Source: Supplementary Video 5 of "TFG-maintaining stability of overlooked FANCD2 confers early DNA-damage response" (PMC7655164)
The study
The authors compare two forms of the DNA-repair protein FANCD2, called V1 and V2, in human cells after DNA damage, and test whether the protein TFG affects them. They use tagged proteins, deletion mutants and TFG silencing.

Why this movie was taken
It is one of four matched live-imaging conditions (Videos 2-5) with normal or mutant partners. By the order in the figure legend, this one shows U2OS cells with TFG silenced, co-transfected with GFP-tagged wild-type FANCD2-V2 (green) and RFP-tagged mutant TFG lacking amino acids 5-100 (red), after UVB (25 J/m2). The matching condition uses wild-type RFP-TFG. Confocal imaging; panels appear to be green (top left), red (top right) and merge (bottom left), with bottom right empty. The legend gives one image every 30 min, the methods every 15 min for 4-6 h; about 6 distinct images are present. No clock or scale bar.

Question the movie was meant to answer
Where is the green FANCD2-V2 signal in the cell after UVB, and does its location or intensity change over time when the only introduced TFG is the deletion mutant?

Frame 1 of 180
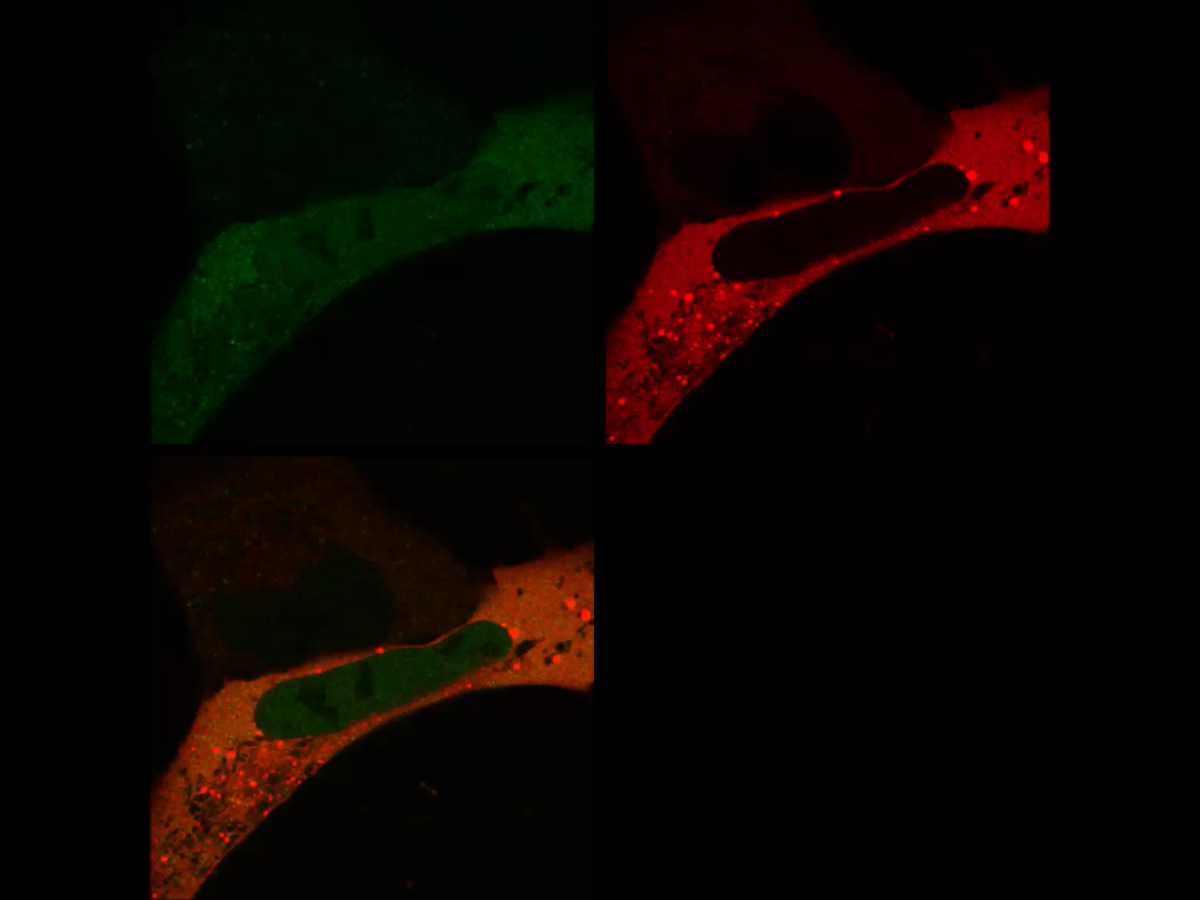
FANCD2 is a DNA-repair protein. In the Fanconi anaemia pathway it is known to be monoubiquitinated with its partner FANCI and clamped onto damaged chromatin, often in nuclear foci. TFG is best known as a cytoplasmic scaffold at ER exit sites, where its N-terminal PB1 domain helps it self-assemble. Deleting residues 5-100 removes essentially that domain, so with endogenous TFG silenced, the experiment asks whether GFP-FANCD2-V2 still localises and persists normally after UVB.

At the start, one elongated U2OS cell expresses both proteins well, beside a weakly expressing neighbour. FANCD2-V2 occupies both nucleus and cytoplasm. It is about 35-55% brighter in the smooth cytoplasm at either end of the nucleus than inside it, and slightly dimmer than the nucleus where organelles crowd the cytoplasm. Within the nucleus it is diffuse, sparing dark patches that are probably nucleoli, and shows no obvious repair foci. Mutant TFG is almost wholly cytoplasmic, leaving the nucleus as a sharp void; it forms a diffuse pool plus round bodies, densest in the organelle-rich cytoplasm at one end of the nucleus. It therefore still clusters without PB1, perhaps through its disordered remainder, fragments of which condense on their own in vitro [PMC12009431], or through overexpression or capture in vesicles. FANCD2-V2 is not clearly concentrated in these bodies, so the two share cytoplasm without visible co-assembly. The silencing itself cannot be seen, and this frame sets only the baseline.

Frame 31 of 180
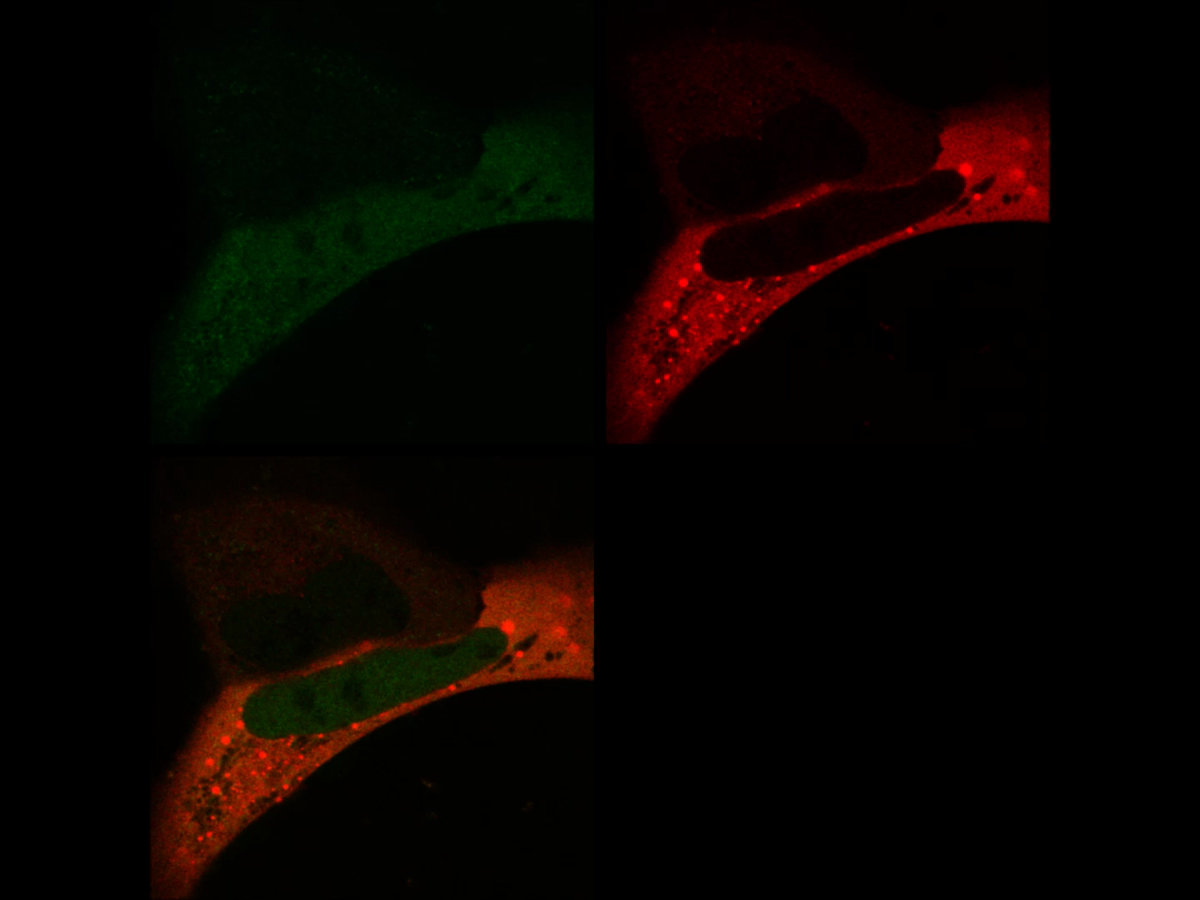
FANCD2-V2 loses its cytoplasmic excess over the first imaging interval after UVB (probably 30 min, though the sources differ). Its signal in the smooth cytoplasm at both ends of the nucleus falls by about a third, while the nucleus and the organelle-rich cytoplasm lose only about 5%, so nucleus and cytoplasm are now nearly even. Mutant TFG falls only 10-15% in the same smooth cytoplasm, so thinning alone is unlikely to explain the drop. The nucleus does not gain signal, so import is not shown; selective cytoplasmic loss, import masked by bleaching, or a focus change, suggested by softer margins, could each contribute. FANCD2-V2 still spares the probable nucleoli and forms no visible foci, although a chromatin-bound fraction could be hidden in the diffuse overexpressed pool.

Mutant TFG stays excluded from the nucleus. Its round bodies persist at both ends of the nucleus and along its flanks, while the organelle-rich cytoplasm now shows fewer tiny puncta among the larger bodies. Small bodies may have moved or fused, but no fusion is seen, and some bodies have blurred as the focal plane shifted, so the count is unreliable. FANCD2-V2 still does not gather in them. The cell remains well spread with a smooth nucleus, giving no sign of early UV-induced death.

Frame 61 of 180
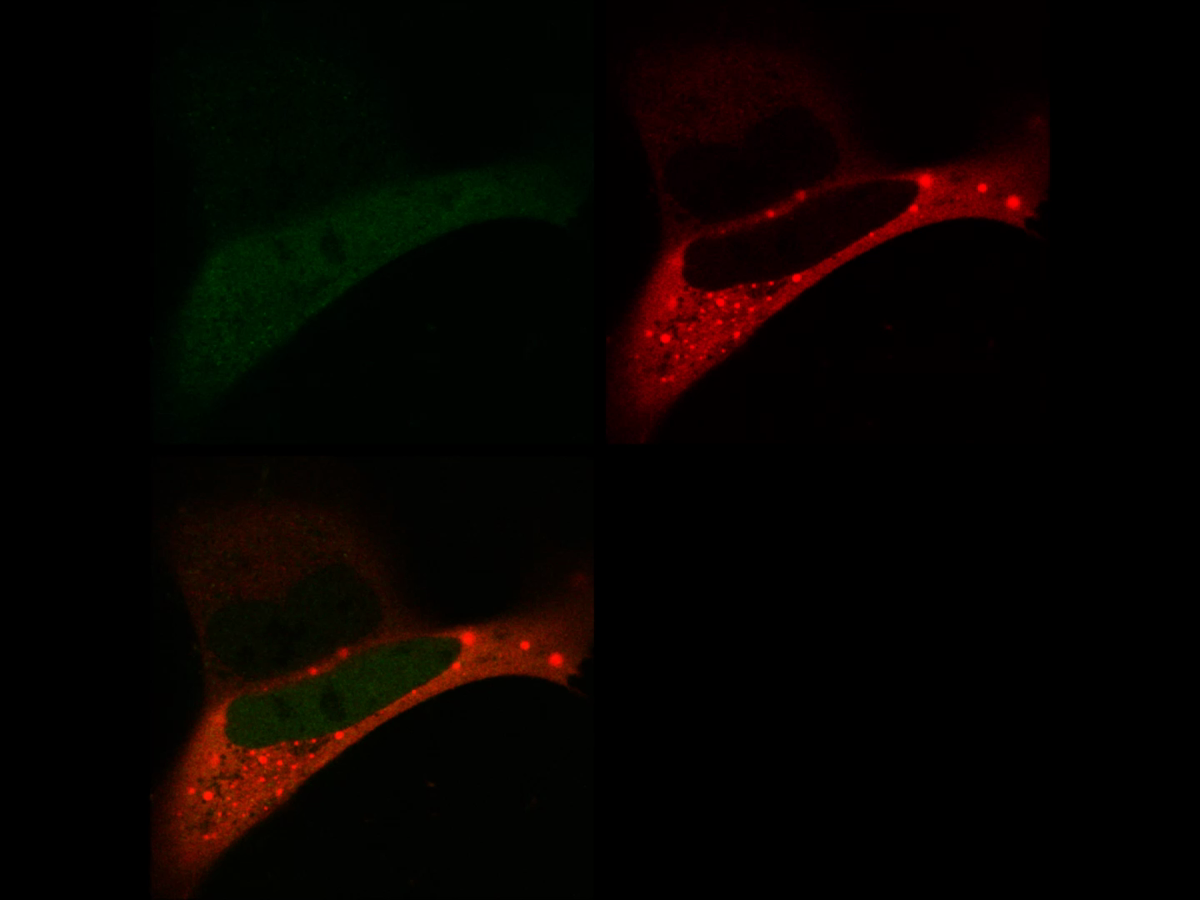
Both cells are drawing in. The neighbour's thin sheet has pulled back along the brighter cell's nucleus, opening a gap where its edge met the brighter cell's broad far cytoplasm. That cytoplasm, beyond the tapered end of the nucleus, has itself narrowed, leaving a ragged lower margin, and the brighter nucleus is somewhat shorter, mostly because its tapered tip has withdrawn. Actomyosin contraction or ordinary migration probably reshaped both cells; a tilt out of the focal plane could contribute, and UVB need not be the cause.

FANCD2-V2 still fills nucleus and cytoplasm at similar levels, spares the probable nucleoli and forms no visible foci. It is about 10% dimmer in both the nucleus and the organelle-rich cytoplasm, which fits bleaching or a focus shift as well as modest loss, so this interval gives no sign of net transport or selective depletion.

Mutant TFG remains outside the nucleus. Its puncta in the organelle-rich cytoplasm are about as numerous as in the previous image, while the body at the nuclear tip is now clearly larger. It may have grown or merged with others, or come better into focus; no fusion is seen. FANCD2-V2 still shows no enrichment in the bodies.

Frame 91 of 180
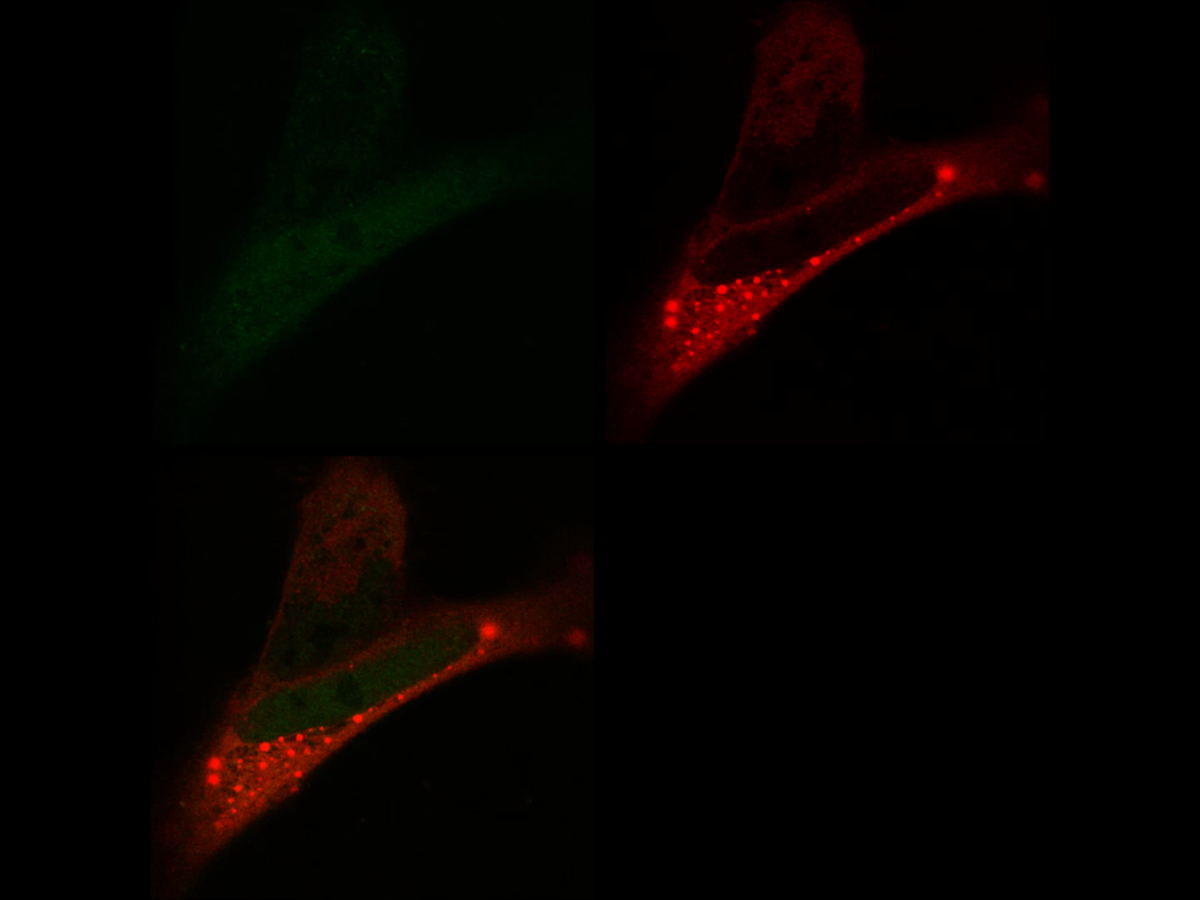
The neighbouring cell goes on retracting, now from its far side, from a broad sheet to a narrow column with its nucleus against the brighter cell. Both tagged proteins look clearer in it, probably because its cytoplasm is now thicker rather than because expression rose. Contraction or migration could do this; UV stress is possible, but neither cell blebs or fragments.

In the brighter cell, FANCD2-V2 falls by a similar 15-20% in the nucleus and the organelle-rich cytoplasm, arguing against wholesale nuclear import. Beyond the nuclear tip it drops by almost three quarters, so the nucleus looks relatively brighter there. Mutant TFG drops by about 60% in the same place, so most of that loss is probably thinning or defocus of the far cytoplasm, which is blurred, rather than selective removal of FANCD2-V2. FANCD2-V2 still forms no clear nuclear foci and does not gather in the TFG bodies.

Mutant TFG's diffuse pool holds its level in the organelle-rich cytoplasm. Fewer small puncta are resolved there, and two large bodies now lie side by side near the blunt end of the nucleus, with another at its tapered tip. Small bodies may be merging, but the focal shift makes this uncertain.

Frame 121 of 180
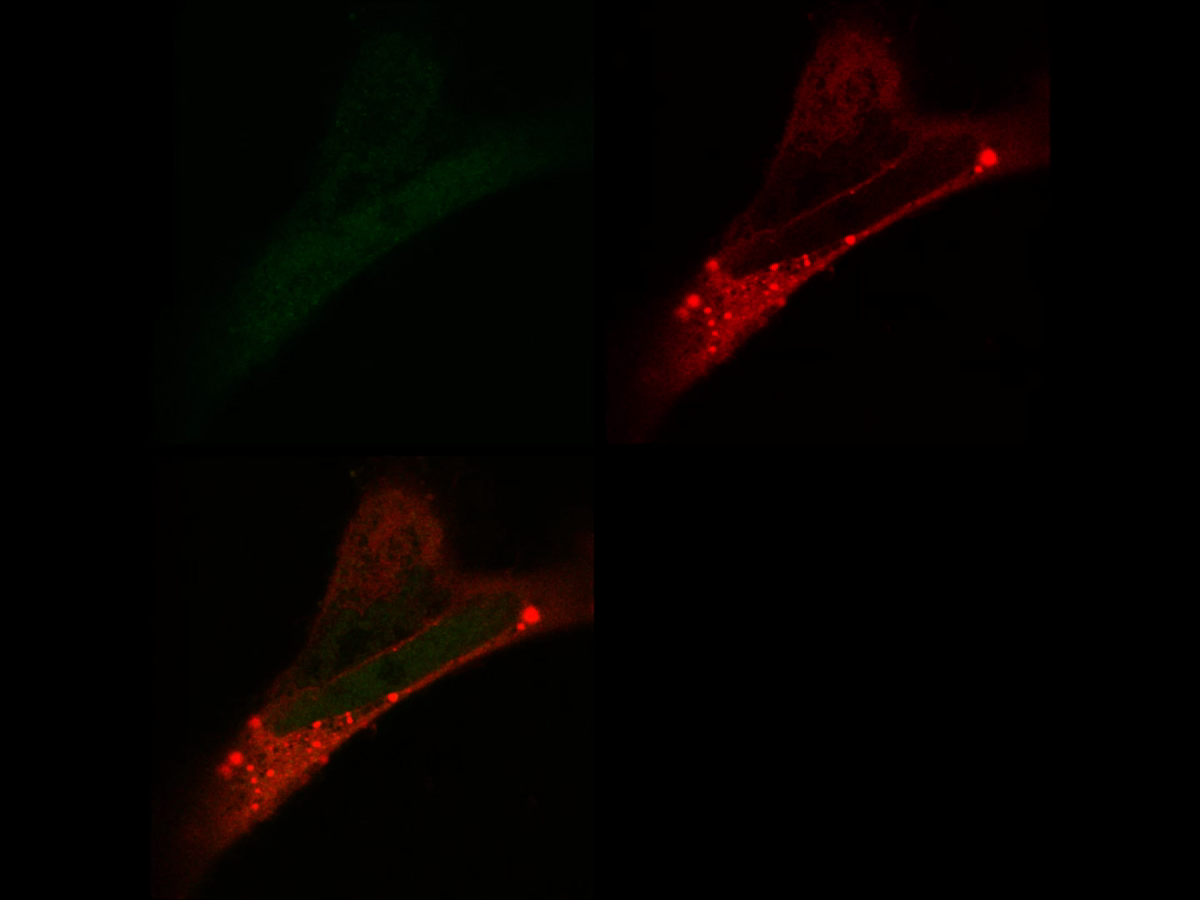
FANCD2-V2 barely changes over this interval. It loses only about 5% in the nucleus and in the organelle-rich cytoplasm alike and stays diffuse, with no clear repair foci. Such a small loss in both compartments fits bleaching or slow protein decline better than nuclear import or export, but the images cannot separate these two. The smooth cytoplasm near the blunt end dims more, partly together with mutant TFG, as it thins or leaves focus.

The brighter cell's nucleus moves toward its tapered end by roughly a seventh of its length, and the TFG body on its flank travels with it, so this is probably the start of migration or of retraction from the organelle-rich end. The two cells pack more tightly. The neighbour continues to shorten, and only a thin strip of mutant TFG-containing cytoplasm now separates its nucleus from the brighter cell's, which looks narrower and straighter. Crowding or cytoskeletal tension probably deforms that nucleus; neither cell fragments.

Mutant TFG keeps its large bodies at the nuclear tip and flank. The pair near the blunt end still lie side by side, one now out of focus, so they have neither clearly fused nor separated, and the diffuse pool in the organelle-rich cytoplasm remains strong. FANCD2-V2 still does not collect in the bodies.

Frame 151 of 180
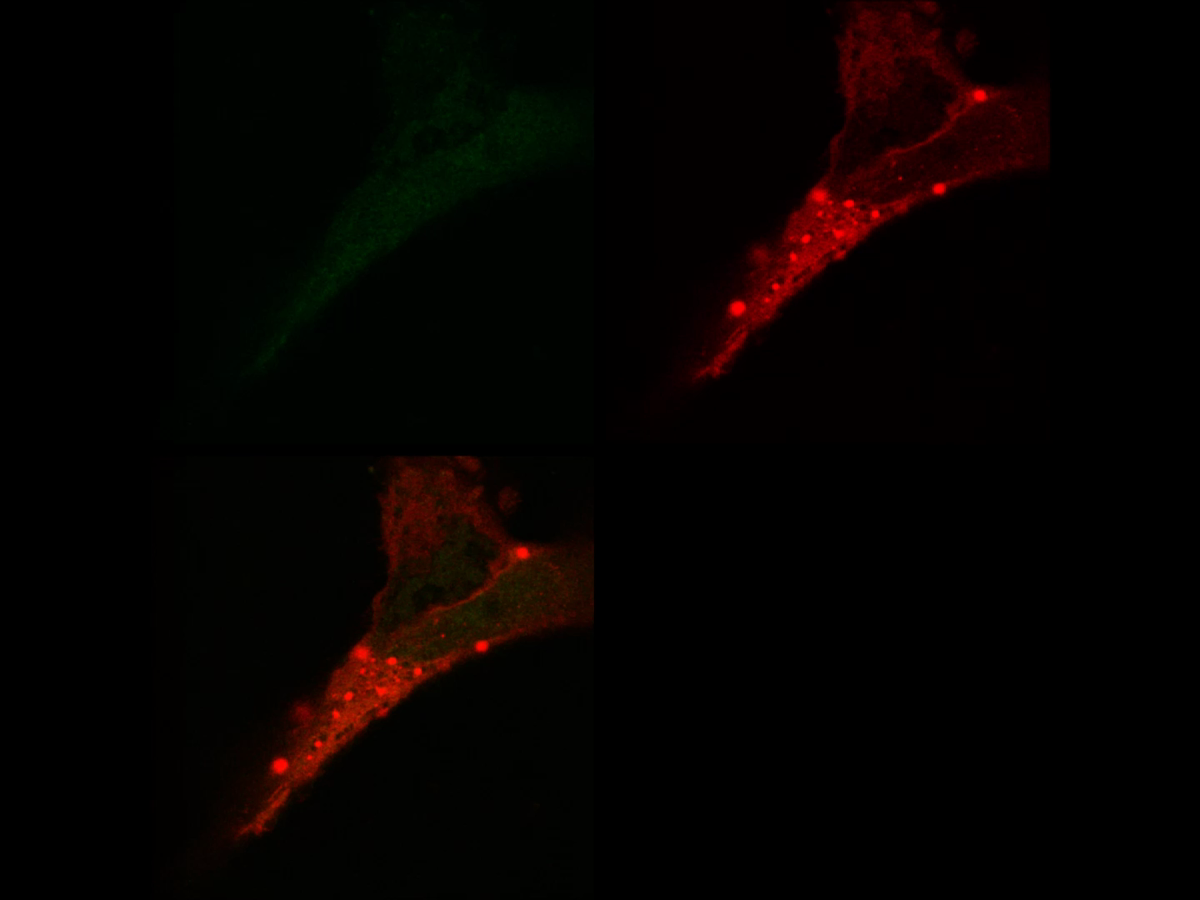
The brighter cell has shifted its nucleus and organelle-rich cytoplasm toward the tapered end, drawing the cytoplasm behind into a narrow, streaked tail. This resembles rear retraction during migration, probably driven by actomyosin, though UV-induced detachment is possible.

The neighbour now has rounded protrusions at its far margin, one apparently separate. These are probably blebs, perhaps from cortical contraction or early UV stress, but its nucleus is not condensed or fragmented, so death is not established.

FANCD2-V2 remains faint and diffuse in nucleus and cytoplasm, extending into the tail without clear foci. Its cytoplasmic persistence again argues against wholesale nuclear import, and there is little convincing further loss.

Mutant TFG keeps its bodies, some carried along with the cell, and still does not visibly concentrate FANCD2-V2. Haze and small puncta now overlie the brighter nucleus; because its boundary is also less sharp, the optical section probably includes cytoplasm above or below it, rather than showing TFG entry.

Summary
FANCD2 works on damaged chromatin, while TFG normally scaffolds cytoplasmic ER exit sites. Here V2 is followed after UVB with TFG silenced and only TFG lacking most of its PB1 domain added back. The six images probably span 150 min: the other videos, with 9-14 images, reach the stated 4-6 h only at 30-min intervals. At 15 min this one would span 75.

At frame 1, FANCD2-V2 filled nucleus and cytoplasm, brighter in smooth cytoplasm, spared probable nucleoli and formed no visible foci. By frame 31 (30 min) that cytoplasmic excess had gone. Mutant TFG stayed cytoplasmic, in a diffuse pool and round bodies. Around frames 61-91 (60-90 min), both cells drew in and FANCD2-V2 dimmed in both compartments. By frame 121 (120 min) the nuclei were pressed together and the brighter one was advancing. At frame 151 (150 min), the brighter cell had retracted into a tail and its neighbour had probable blebs, yet FANCD2-V2 remained diffuse. Mutant TFG bodies persisted without visibly enriching it. Death was not established.

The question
Partly answered. FANCD2-V2 lies in both nucleus and cytoplasm throughout, with no clear foci and no wholesale relocation. The one clear shift comes first: between frames 1 and 31, smooth cytoplasm loses about a third while the nucleus loses about 5%. Mutant TFG falls much less there, but the nucleus gains nothing, so selective cytoplasmic loss, masked import and focus cannot be separated. The nucleus stands out in the merge mainly because mutant TFG is excluded, not because V2 accumulates there.

Nuclear intensity falls by roughly 40% from frame 1 to 151, mostly between frames 31 and 91. Bleaching, focus and protein decline cannot be separated, but the tagged FANCD2 signal dims at least as much in matched Videos 2-4, so the fading is not peculiar to this condition. In Video 3 it becomes strongly nuclear within one interval, a change that would have been obvious here. Which partners each video carries was not confirmed, and one well-expressing cell cannot show that the deletion causes either result.

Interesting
First, TFG bodies form and persist without most of PB1, and the one at the nuclear tip is already larger by frame 61. Fragments of TFG's disordered region condense alone in vitro [PMC12009431], so that region may suffice, or the bodies may be overexpression aggregates or tag-filled lysosomes, where acid can quench fluorescence [PMC3931630] and might hide GFP. Similar bodies appear later in Videos 2-4, so they are not special to this cell. FRAP, LAMP1 and SEC31 staining, and expression near endogenous levels would test their identity.

Second, both cells contract, with a tail and probable blebs by frame 151. This could be UV stress, loss of TFG-dependent secretion or ordinary migration. The shape change is certain, the cause is not. Unirradiated and wild-type-rescued cells, with caspase and myosin reporters, would separate these.

Third, much FANCD2-V2 is cytoplasmic, although FANCD2 carries an N-terminal nuclear localisation signal, without which it stays in the cytoplasm [PMC3836817]. Overexpression, a masked signal or GFP cleaved from the fusion could explain this; none is tested here. A blot for intact fusion and staining of endogenous protein would decide. The mutant TFG haze and puncta over the brighter nucleus at frame 151 are probably overlying cytoplasm, so confidence in envelope leakage is low.

